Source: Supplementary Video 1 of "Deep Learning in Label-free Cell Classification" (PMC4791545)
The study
The authors image unlabelled cells flowing through a microfluidic channel with time stretch quantitative phase imaging, extract size, phase and light-loss features from each cell, and test how well these features classify cell types.

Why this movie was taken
It illustrates the raw phase measurement for OT-II hybridoma T cells, used as a model for normal white blood cells; a companion video covers SW-480 colon cancer cells. There is no stain. Each laser pulse is a one-line "rainbow flash" across the channel, and successive lines build the image. Left: map of lateral position against flow position (µm); it has no colour bar, so colour is presumably optical path difference. The dashed line at flow position 0 carries four coloured marks. Right: optical path difference (nm) against time at these four lateral positions (-34, -11, 11 and 34 µm), in matching colours; the full traces are drawn throughout and a vertical dashed line marks the current time. The printed clock runs from 0 to 847 µs, about 2.1 µs per frame. Stated flow speed 1.3 m/s.

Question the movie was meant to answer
How does the optical path difference at four points along the rainbow line change over time as cells flow through the field of view?

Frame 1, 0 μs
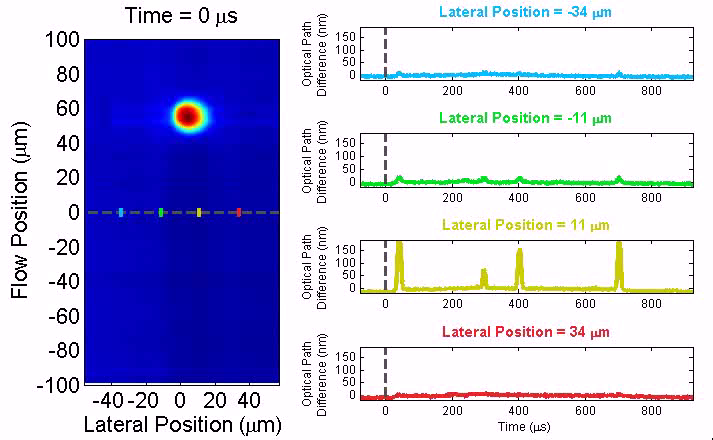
The system is a dilute suspension of OT-II hybridoma T cells, an immortal line made by fusing a T cell with a thymoma cell, carried single file through a microchannel. Contrast comes from the cells themselves: protein, nucleic acid and other solids in the cytoplasm and nucleus raise the refractive index above that of the medium and delay light. Optical path difference therefore reports cell thickness multiplied by excess index, which is closely related to dry mass per area. The experiment probes this physical phenotype; at 847 µs it is far too short for growth, signalling or active shape change.

Now one cell is upstream of the detection line, about 55 µm away. It is nearly round and roughly 15-20 µm across, with the delay greatest centrally and falling smoothly to the rim, as expected of a detached, roughly spherical cell that is thickest in the middle. No nucleus can be distinguished. At 1.3 m/s it should reach the line at about 42 µs, matching the first peak in the 11 µm trace. That trace holds three later peaks, near 300, 400 and 700 µs, so at least four bodies pass; any that is small or lies to one side of the sampled point would be missed. The weak second peak could mean a smaller or less dense cell, or one cut nearer its edge.

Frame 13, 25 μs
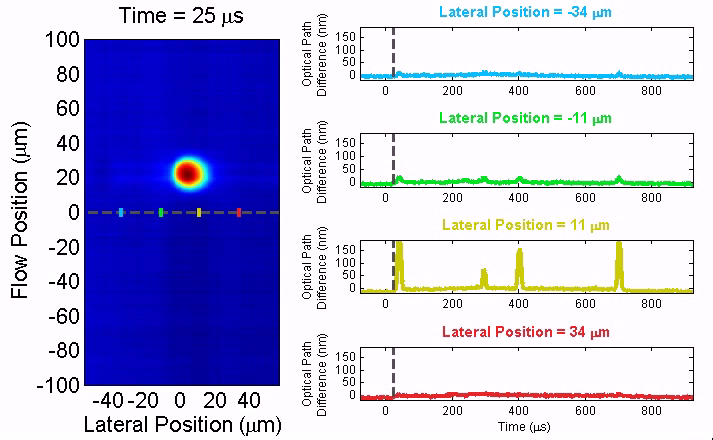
The T cell is being carried passively by the fluid. It moves from about 55 to 22 µm upstream of the line in 25 µs, a steady 1.3 m/s, and stays near 5 µm across the channel. T cells crawl at around 10 µm per minute inside lymph nodes (PMC4865483), millions of times slower, so its own motility contributes nothing here.

The cell's outline and central delay do not visibly change, but this is weak evidence that it resists deformation. The faint texture of the empty medium shifts along at the same 1.3 m/s, so the map is almost certainly one fixed picture, assembled from line scans and slid at the stated speed. The roundness itself is real information: cortical tension probably keeps this detached cell nearly spherical under flow.

The cell's centre should cross near 42 µs. The 11 µm point will cut it off-centre. The -11 µm point lies several micrometres outside its rim, so the small bump there is probably optical spread rather than cell material.

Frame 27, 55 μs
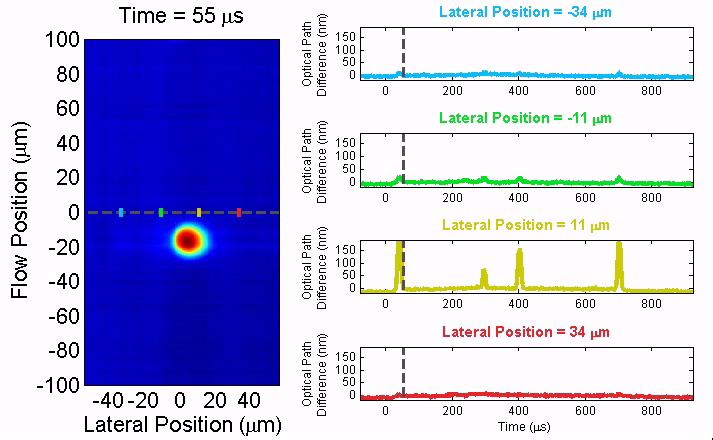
The T cell's body passes through the line of light, so its cytoplasm and nucleus delay each pulse while it is there. Its leading edge has reached the line by 35 µs, its centre crosses near 42 µs and its trailing edge is leaving at about 51 µs. About 16-17 µs at 1.3 m/s gives a cell roughly 20 µm long, matching its width and supporting a nearly spherical body.

The 11 µm trace reaches the top of its scale, about 190 nm, although it cuts about 6 µm off-centre. Through about 16 µm of cell, that implies an average index at least about 0.01 above the medium if the value is for a single pass, and half that if it is not, since light in this type of instrument is reflected back through the cell (PMC6668572). Mouse CD4 T cells hold about 15 g of protein per 100 mL in other work, an index excess of about 0.03 (PMC5532204). The cell may therefore be thinner along the light path than it is wide, or more dilute than a resting T cell, and optical spread may lower the reading.

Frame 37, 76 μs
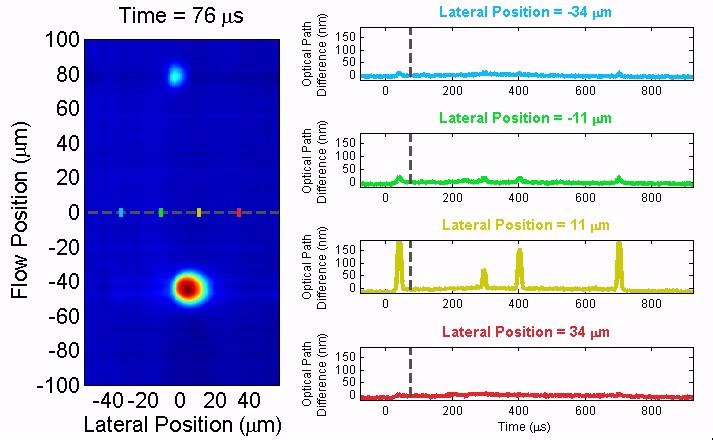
A second, much smaller particle enters upstream at about 59 µs, following the T cell, which is now 44 µm past the line. The newcomer is only about 10 µm across and 13 µm along the flow, roughly 60% of the T cell's diameter, so it would hold about a quarter of the volume if both are spheres. Its central delay is about a third of the T cell's and its delay summed over the whole body only about a tenth. Small size at equal index would give about 60% and a quarter, so size explains only part of the difference: its solids are probably also more dilute, or it is flattened. It could be an apoptotic fragment, a shrunken dying cell or debris; phase alone cannot settle which, and a small live cell is not excluded.

Both keep the 1.3 m/s pace, but shared map shifting makes this poor evidence of equal speeds.

The particle, centred near -2 µm, should cross at about 137 µs, where no trace peaks: it slips between the -11 and 11 µm points, which shows that the traces can miss small objects.

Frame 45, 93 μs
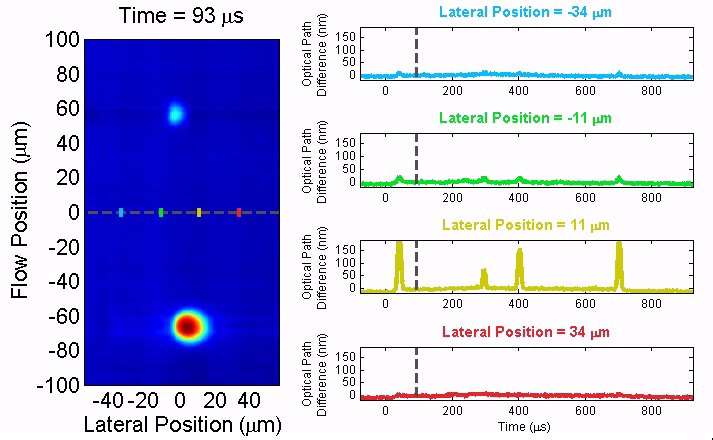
The system did not visibly change: the T cell and the small particle are both still carried by the fluid, each moving about 22 µm in 17 µs, to 66 µm past the line and 57 µm before it. Only suspension medium crosses the line in this interval, and all four traces stay near baseline. The medium is the reference from which delay is measured, so this baseline shows that it is optically uniform, and that the large signal is the excess contributed by the cell's own solids.

The two bodies remain about 123 µm apart, roughly six T cell diameters. At this dilution each is measured alone, and they probably disturb each other's flow very little.

The T cell's strongest delay lies slightly to one side of its outline, with a broader, weaker rim on the other. An eccentric nucleus or uneven cytoplasm could cause this, but so could optical blur across the line. The cell's picture is the same before and after it crosses, as expected if one picture is being shifted, so its persistence does not help decide between them.

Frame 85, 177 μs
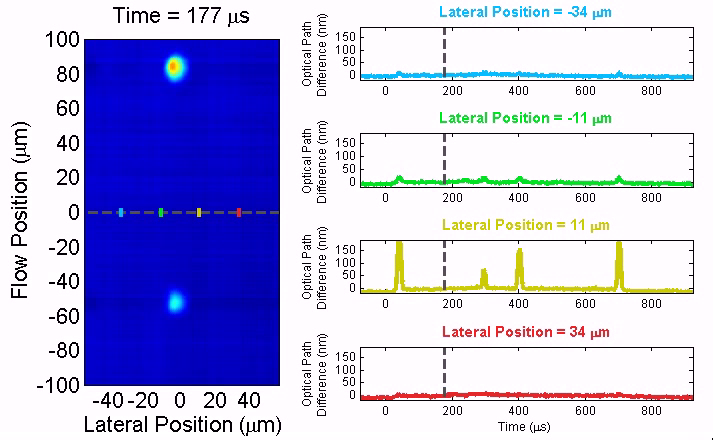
The suspension delivers a third body while the first T cell leaves the field, its last visible part passing 100 µm downstream after 120 µs. The small particle straddles the line at 136 µs, as predicted, and is now 52 µm past it. No trace shows a clear peak then, which confirms that its solids passed between the sampled points.

The newcomer, first seen at 163 µs and now 84 µm upstream, is roughly 14 µm across and 16 µm along the flow, and its central delay lies between those of the other two. Summed over the whole body, its delay is more than twice the small particle's but under a third of the first cell's. Its outline at half its own central delay is nearly the small particle's size, so what separates these two is mainly how much delay they add. It is probably a small T cell, though a dying, shrunken one is possible. Proliferating cells about double their mass between divisions, so cell-cycle stage could explain part of its difference from the first cell but not all of it.

Centred near -2 µm, the newcomer should cross at about 242 µs, matching only a faint bump at -11 µm. It is not the source of the 300 µs peak.

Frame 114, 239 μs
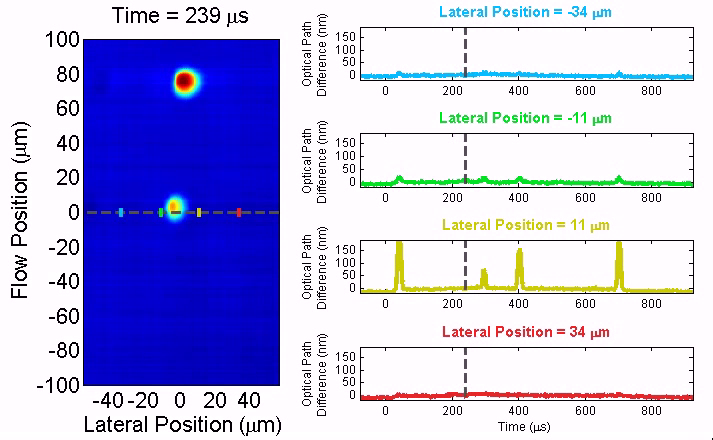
A fourth body, most likely another full-sized T cell, enters upstream by 218 µs as the small particle leaves downstream. The newcomer is nearly round, about 17-18 µm across, and its central delay reaches the top of the map's range, like the first cell's, as expected from a thick, solids-rich body. It is now 76 µm upstream and should cross at about 297 µs, making it the source of the roughly 75 nm peak near 300 µs. Centred near 4 µm, it will be sampled by the 11 µm point about 7 µm off-centre, where a sphere thins sharply. That favours the edge-cut explanation for the weak peak over a small or dilute cell.

The third body straddles the line, its centre due at about 241 µs. The 11 µm trace stays at baseline and the -11 µm trace barely rises, because the cell's solids pass between these points. A single trace therefore reports which part of a cell was sampled as much as its dry mass; comparing cells needs the whole map.

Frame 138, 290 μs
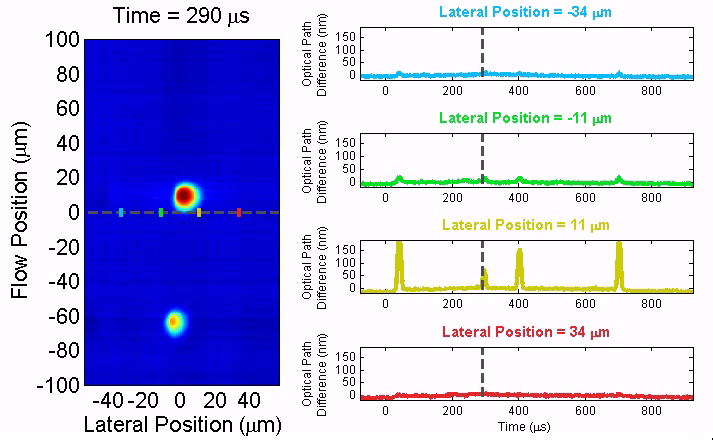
The fourth T cell is just starting to cross the line of light: its leading edge arrives at about 290 µs, with its centre still about 10 µm upstream and due near 297 µs. The 11 µm trace is at the foot of its 75 nm peak, supporting this cell as the source. The third body has left the line and is carried 63 µm downstream.

The third and fourth bodies both have their strongest delay displaced to the same side, with a broader, weaker rim on the other. Freely suspended cells should carry off-centre nuclei in varied directions, so this shared asymmetry favours an optical or reconstruction effect over the eccentric nucleus suggested for the first cell, though two or three cells cannot exclude chance.

The third body is longer along the flow than across it, while the fourth is nearly round on the same scale. The third may be genuinely ovoid, but the small second particle, which crossed at almost the same place near -2 µm, is elongated in the same way, whereas the first and fourth cells, centred nearer 4-5 µm, look round. The line of light may therefore compress widths at that place, so elongation here is weak evidence about cell shape.

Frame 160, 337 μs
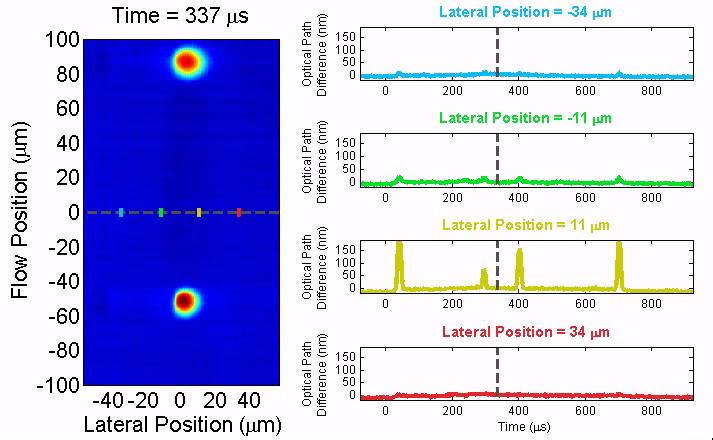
The fourth T cell crosses the line of light and leaves by about 305 µs. Its centre passes near 297 µs, on the 75 nm peak, which confirms it as the source, and it is now 52 µm downstream. The third body has left the field.

A fifth body, probably another T cell, enters at about 321 µs and is now 87 µm upstream. It is broader than the fourth, roughly 20-22 µm against 17-18 µm, yet its central delay is lower. A larger sphere of equal index should delay light more, so this cell probably holds its solids more dilutely, perhaps because it has taken up water, or it is flatter along the light path. Defocus could also spread and weaken its signal.

It should cross near 404 µs, matching the roughly 155 nm peak at 11 µm. That peak is twice the fourth cell's, reversing their central ranking, because the broader cell is sampled farther inside its rim.

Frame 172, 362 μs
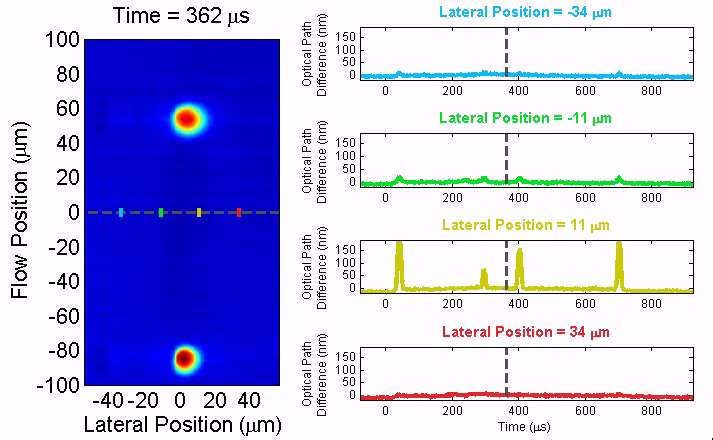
The suspension carries the two T cells on without visible change. In 25 µs both advance about 33 µm: the fourth cell is now 85 µm past the line, near the downstream edge, and the fifth is 54 µm before it, still due near 404 µs. Only medium crosses the line, so all four traces stay near baseline.

The fifth cell also has its strongest delay displaced to the same side, with a weaker rim on the other. This further favours an optical effect over eccentric nuclei, since suspended cells in shear should tumble into varied orientations. That weak rim faces the 11 µm point, so the coming peak may partly reflect spread light rather than cell material.

Length along the flow should be less affected by spread across the channel. At about 21 µm against 19 µm, the fifth cell would have roughly 1.4 times the fourth's volume if both are spheres at equal speed, within the twofold range of a growing, dividing population.

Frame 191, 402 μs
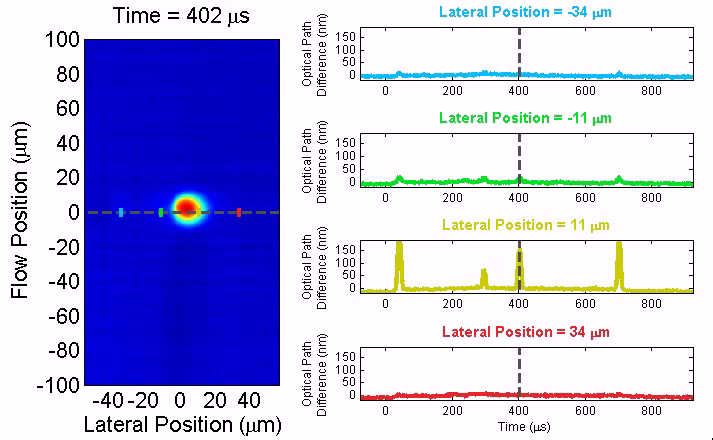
The fifth T cell now straddles the line of light, so its cytoplasm and nucleus are delaying each pulse. Its leading edge arrives at about 396 µs and its centre is only about 2 µm upstream, on the roughly 155 nm peak at 11 µm, which confirms it as the source. The fourth cell has left downstream.

The first and fifth cells allow a closer comparison than earlier pairs, as both are over 20 µm across and sampled roughly 6 µm off-centre. The first reached about 190 nm, so the fifth reads about a fifth less. Delay falls steeply there, however, and the fifth cell's centre lies about half a micrometre farther from the point, which accounts for part of the gap; at matched distances from their centres it delays light about 10-15% less. It is also slightly shorter along the flow. Modestly smaller size, more dilute solids or a flatter shape along the light path could each explain what remains.

The -11 µm point, outside the rim, again shows only a small bump, consistent with optical spread. No cell follows within 100 µm, so only medium should cross until about 480 µs.

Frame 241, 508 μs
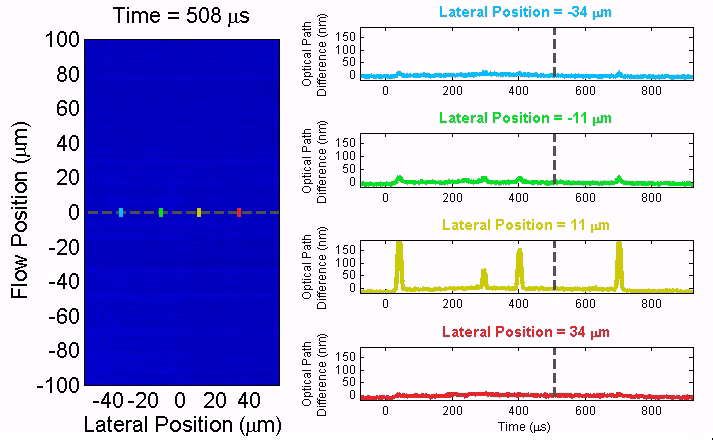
The suspension carries the fifth T cell out of the field, leaving only medium in view. The cell finishes crossing the line of light by about 412 µs, is 90 µm downstream at 472 µs and has gone by 491 µs. No body follows, so nothing clearly visible should cross before about 585 µs.

The five bodies crossed 55 to 107 µs apart, about 70 to 140 µm. Such irregular spacing is what randomly mixed, non-adhering cells would produce, though five are too few to test it. The next peak, near 700 µs, should come from a cell entering at about 620 µs, but a small body could still slip between the sampled points before then.

With no cell present, the traces hold near baseline, drifting by roughly 10-15 nm over hundreds of microseconds. A T cell passes in about 16 µs, so this drift is probably instrumental rather than cell material, and it limits how small a fragment one trace can reveal.

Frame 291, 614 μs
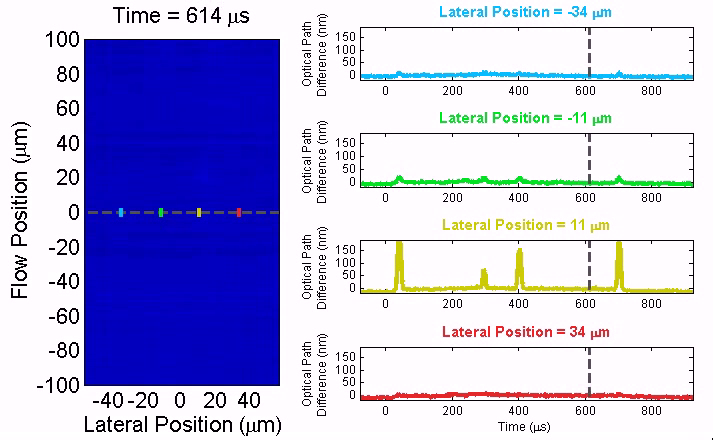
The suspension delivers no T cell in this interval. Medium fills nearly the whole field, and the traces stay near baseline as the line of light meets only liquid. One very faint body may be present: a barely visible patch of delay close to the 11 µm point lies about 43 µm upstream at 597 µs and 22 µm upstream now, matching the 1.3 m/s flow. Its delay is far below even the small second particle's, so it is more likely debris, a membrane fragment or a small vesicle than an intact cell. It should cross near 631 µs, though its signal may be lost in the noise.

With the next T cell due near 700 µs, the gap since the fifth will be almost 300 µs, against 55 to 107 µs before. If bodies arrive at random, about 130 µs apart on average over the whole record, one gap in ten would be that long, so it needs no clumping or adhesion. That cell's leading edge should enter almost immediately.

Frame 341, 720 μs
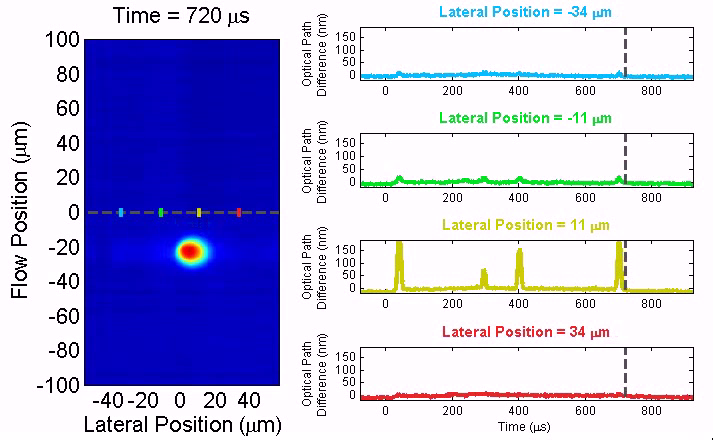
The suspension delivers a sixth body, almost certainly a full-sized T cell, whose cytoplasm and nucleus delay the light as it crosses the line at about 702 µs. This confirms it as the source of the last large peak at 11 µm. It keeps the 1.3 m/s pace and is now 23 µm downstream.

The cell closely resembles the fifth rather than the first: it is about 20 µm along the flow and somewhat wider across it, and its central delay stays just below the top of the map's range, which the first and fourth cells reach. Its trace nevertheless rises to about 190 nm or more, above the fifth's 155 nm, because its centre lies near 7 µm and is sampled only about 4 µm off-centre. At matched distances from their centres the fifth and sixth cells delay light almost equally. The fifth is therefore not unusually dilute; broad cells of this moderate delay recur, while the smaller fourth cell packs more delay into less width.

Its strongest delay is again displaced to the same side, further evidence against eccentric nuclei. The faint body ahead of it remains barely visible about 25 µm past the line at 650 µs, but left no clear peak near 631 µs, consistent with very little solid material.

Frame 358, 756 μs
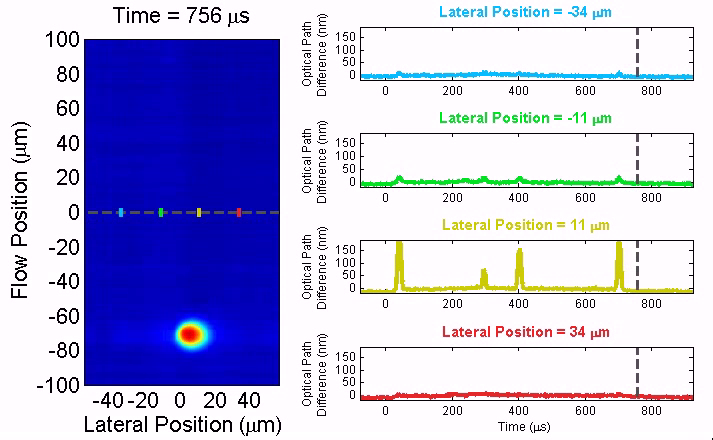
The system did not visibly change: the fluid carries the sixth T cell from 23 to 71 µm past the line in 36 µs, about 1.3 m/s, with no new body entering. Medium fills the field upstream, so nothing clearly visible should cross before about 833 µs.

The six bodies can now be compared across the channel. All had centres between roughly -3 and 7 µm, although the imaged line spans more than 100 µm. Cells left to disperse freely would rarely line up so tightly, so the flow focuses them. The movie alone cannot separate sheath fluid from inertial lift, but a later description of this type of instrument has sheath fluid squeezing the cells into the middle of the view (PMC6668572). The random arrival suggested earlier therefore applies only along the flow.

A faint band of delay extends sideways from this cell, far beyond its rim. T cells have no extension that wide and diffuse, so it further supports optical spread as the source of the small bumps at -11 and -34 µm.

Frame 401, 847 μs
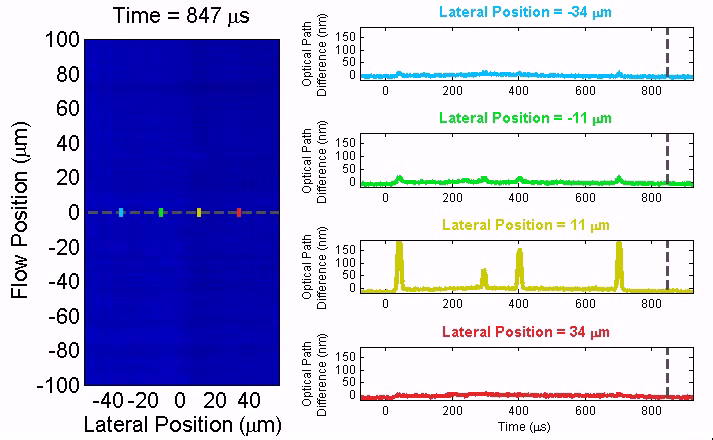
The fluid carries the sixth T cell out of the field, leaving only medium. The cell is about 90 µm past the line at 771 µs and has left by about 786 µs. No clear body follows within 100 µm upstream; at most a patch even fainter than the earlier one crosses near 826 µs, too weak to call a cell.

The movie thus shows six distinct bodies: five probable T cells and one small particle. Only four give clear peaks at 11 µm, so the four traces sample this focused stream incompletely. The probable T cells differ in both diameter and central delay, and the fourth, smaller than the fifth and sixth but with a stronger central delay, shows that size and solids content need not rise together. That is why measuring both could help distinguish cell types.

At roughly 14-24 µm, these cells are larger than resting mouse CD4 T cells, whose measured volume corresponds to about 7 µm (PMC5532204). Blur may widen them here, but a cell fused from two mouse thymoma lines averaged 16 µm against 12 µm for its parents, with a near-tetraploid chromosome number (PMC2010848). The fusion, tumour parentage and continued proliferation therefore probably explain the size, making this line an imperfect size model for normal white blood cells.

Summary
Suspended OT-II hybridoma T cells are carried through a line of light at about 1.3 m/s. Protein, nucleic acid and other solids delay light more than the medium does, so optical path difference reports thickness times excess refractive index, close to dry mass per area. Six distinct bodies cross, at about 42, 137, 241, 297, 404 and 702 µs. Five are probable T cells, roughly 14-24 µm across. The second, about 10 by 13 µm and with only about a tenth of the first cell's total delay, may be a fragment, a shrunken dying cell, debris or a small live cell. A fainter possible body passes near 631 µs. Between them only medium crosses, with the longest clear gap from about 412 to 694 µs. The probable T cells are nearly round to slightly oval, probably because cortical tension rounds detached cells. No active response is seen or expected within 847 µs. Because each body's picture is the same before and after crossing and even the medium's texture shifts with it, the movie cannot show deformation or independent speeds.

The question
The movie answers this clearly for the four sampled points, but only partly for the cells. At 11 µm, optical path difference stays near baseline (which drifts by 10-15 nm), then rises and falls within about 20 µs as each of four T cells passes: to about 190 nm, the top of the scale, near 42 µs, about 75 nm near 297 µs, about 155 nm near 404 µs and again about 190 nm or more near 702 µs. At -11 µm only bumps of about 20 nm or less appear; -34 µm shows fainter echoes, and 34 µm stays almost flat. Frames near 290, 402 and 702 µs match cells to peaks. Frames near 136 and 239 µs show bodies crossing without clear peaks, because their solids pass between the points. Peak height also depends on sampling: the fifth and sixth cells have nearly equal central delays, and the sixth reads higher because its centre lies nearer 11 µm.

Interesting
First, the fourth body is smaller than the fifth and sixth but delays light more at its centre. Its solids may be packed more densely, or the broader cells may be swollen or flatter. Moderate confidence in the difference, low in its cause; defocus remains possible. Refocused or tomographic imaging, with viability dye and osmotic controls, would test it.

Second, the second particle could be an apoptotic fragment or a shrunken dying cell. Low confidence: its delay is weaker than its size alone predicts, but blur may inflate that size, and the third body, a probable T cell, has a similar outline with twice the central delay. Annexin V and DNA staining, matched to phase images, would separate these from debris and small live cells.

Third, the two smallest bodies are centred near -2 to -3 µm and the four larger near 3-7 µm. Size or stiffness could affect how flow positions cells. Low confidence with six bodies: bodies also look wider relative to their length the farther they lie toward positive positions, and a similar trend appears in the companion colon cancer cell movie, so the optics probably distort widths across the line. Graded beads, several flow rates and actin-softened cells would test this, using many more events.

